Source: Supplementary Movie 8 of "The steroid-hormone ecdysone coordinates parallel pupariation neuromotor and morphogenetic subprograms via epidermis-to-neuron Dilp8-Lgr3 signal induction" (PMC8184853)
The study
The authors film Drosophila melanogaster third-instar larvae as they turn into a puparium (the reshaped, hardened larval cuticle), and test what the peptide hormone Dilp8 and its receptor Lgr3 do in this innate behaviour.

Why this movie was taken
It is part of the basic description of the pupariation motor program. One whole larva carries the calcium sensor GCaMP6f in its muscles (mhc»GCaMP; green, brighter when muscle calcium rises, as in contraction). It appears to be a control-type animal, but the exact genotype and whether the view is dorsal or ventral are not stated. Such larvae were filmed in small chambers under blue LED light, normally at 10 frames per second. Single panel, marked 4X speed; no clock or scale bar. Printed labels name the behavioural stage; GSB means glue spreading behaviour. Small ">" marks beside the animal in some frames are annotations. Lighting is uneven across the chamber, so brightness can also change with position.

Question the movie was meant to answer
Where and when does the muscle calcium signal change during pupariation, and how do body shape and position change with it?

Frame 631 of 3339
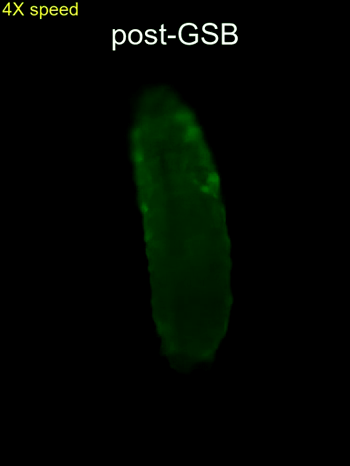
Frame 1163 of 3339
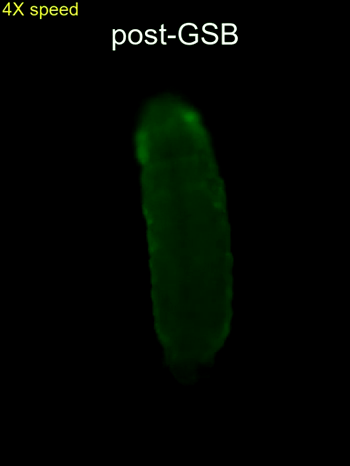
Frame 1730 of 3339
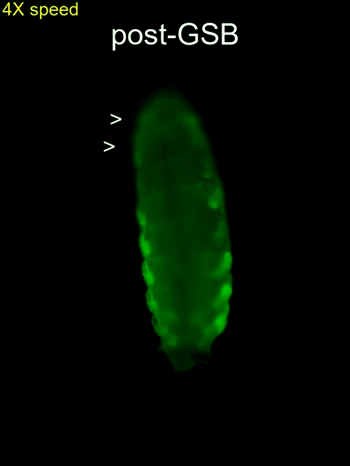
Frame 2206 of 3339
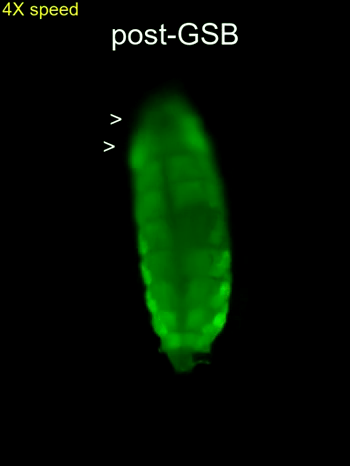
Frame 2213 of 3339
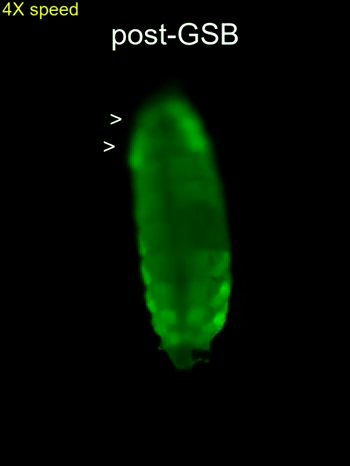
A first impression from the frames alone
Each contraction deforms the rear less over time, while the calcium bursts stay strong. Seen: in the kymograph the rear edge of the body makes large excursions with each burst around frames 600-1000 and much smaller ones by about 1800-2290. The calcium bursts at the same place do not weaken in parallel. Inference: muscle drive and body deformation come apart, as expected if the cuticle stiffens or is held in place during the rhythm. Deformation per unit calcium could therefore give a non-invasive hardening curve, which the earlier notes assumed but could not show. The edge also drifts steadily inward, so part of the change could come from where the line crosses the taper. Exhausted muscle shortening or GCaMP saturation could also contribute.

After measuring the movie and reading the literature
Tail moves less per contraction as puparium sets
In both fly larvae measured, each muscle calcium burst moved the tail less and less as the puparium formed, but in one of them shorter bursts could account for the fall, and stiffening was not measured.

After it has spread its glue, the larva keeps contracting rhythmically while its skin becomes the puparium. The first reader saw the rear edge swing less with each burst while calcium stayed bright, and proposed the ratio as a hardening curve.

The reduced motion is real: 2 of 2 calcium larvae show it. In Movie 8 the reader's line exaggerates it (21.7 to 6.4 px), because the line crosses a taper and what moves is mainly the tail sliding along the body. Following the same patch of tail, excursion still falls from 13.9 to 2.5 px while rear calcium peaks do not fall. Measured against mid-body, which removes sliding of the whole animal, it falls from 16.0 to 2.0 px. In Movie 7 it falls from 10.0 to 6.0 px in that frame.

The hardening curve is less secure. No stiffness was measured, and no larva with delayed hardening was available with post-GSB calcium. Bursts also become much shorter. In Movie 8, per calcium integral, tail motion is flat in the reader's window (rho -0.08), or falls weakly relative to mid-body (rho -0.38). Three results say burst length is not enough there: at matched integral, early bursts move the tail 9.0 px and late ones 3.3 px; long bursts do not restore motion; and after frame 2330 the integral rises while motion falls. But resting brightness rises too, and in one of three brightness-matched bins the fall is absent.

Movie 7 speaks against a general claim. Its motion per integral is flat (rho -0.03), its width excursion does not fall, and a long burst near frame 2800 still moves the tail 12.5 px relative to mid-body. So a fall in gain is seen in 1 of 2 larvae. Hardening, residual tone, altered firing order, glue and turgor remain possible causes.

In both larvae the relaxed tail position moves in further than the contracted one, so the body springs back less. I first thought the contracted position was fixed; the body frame and Movie 7 do not support that.

The source paper largely has this. Supp. Fig. 4i plots strong calcium oscillations with a nearly flat aspect ratio in a control larva, Fig. 4c and 6a compare the two signals, the text links the end of shape change to hardening, and Supp. Fig. 6 reports the shorter bursts. What remains is a per-burst tail measurement in two animals and a warning that calcium peak height is the wrong denominator.

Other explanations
1. Shorter bursts with less time to move and return. For: FWHM and period fall; per-integral gain flat in Movie 7 and, in chamber coordinates, in Movie 8 to 2290. Against in Movie 8: matched-integral and long-burst comparisons; after 2330 the integral rises and motion still falls. As sole cause: about 15% in Movie 8, about 60% in Movie 7.
2. Residual muscle tone holding the tail in (about 15%). For: Movie 8 rear baseline rises 22 to 41 with time (rho 0.93). Against: Movie 7's resting tail moves in 12 px with baseline 24 to 26, although that small rise is significant (rho 0.53); Movie 8 excursion falls in two of three baseline-matched bins. A rising baseline may be optical. Not excluded.
3. Changed firing order: rear-front zero-lag correlation 0.76 to 0.46. Could reduce net shortening. About 10%, not excluded.
4. Line geometry, outline blooming, whole-body sliding: line geometry enlarges the kymograph effect; rejected as the cause because normalised tail tracking and tail minus mid-body both show the fall.
5. Glue attachment or loss of turgor: not testable here.
6. GCaMP saturation or less force per calcium: few displayed pixels near 250 (0-15 per sampled frame) and peaks still rise at the end, but sensor saturation is not excluded.

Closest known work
Nearest opened: PMC8184853 (the source). Same: calcium bursts continuing while shape change fades in a control (Supp. Fig. 4i), read as hardening. Different: whole-body aspect ratio and end times; left as new is only the per-burst tail measurement and the test against burst length.
PMC5226733 (Obst-E, 2017; opened, keyword passages): cuticle material governs puparium contraction, buckling implies muscle force on cuticle; no calcium time course in the passages read.
PMC7815793 (cuticle corset, 2021; abstract only): anisotropic larval cuticle during growth. PMC2942807 (bursicon, 2010; abstract only): hardening hormone.
Only PMC titles and abstracts were searched; older fly pupariation work outside PMC was not checked.

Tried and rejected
Rejected: the claim that the contracted position is constant. Fixed-threshold outline and AR, biased by brightness. First crop that cut off head and flank. Whole-body length and head edge: length did not fall with mean calcium (r 0.02 to 0.53), so they are unreliable. First width method on Movie 7 failed on halo, redone. Kymograph after 2290, when the animal leaves the line. Tail positions across 2290. Movie 7 after about 3600, where view or size jumps. Integer-shift validation is a weak test. Comparing tail position at equal baseline brightness across epochs was uninformative before 2290. Only every 6th or 7th frame was decoded, so peaks are undersampled.

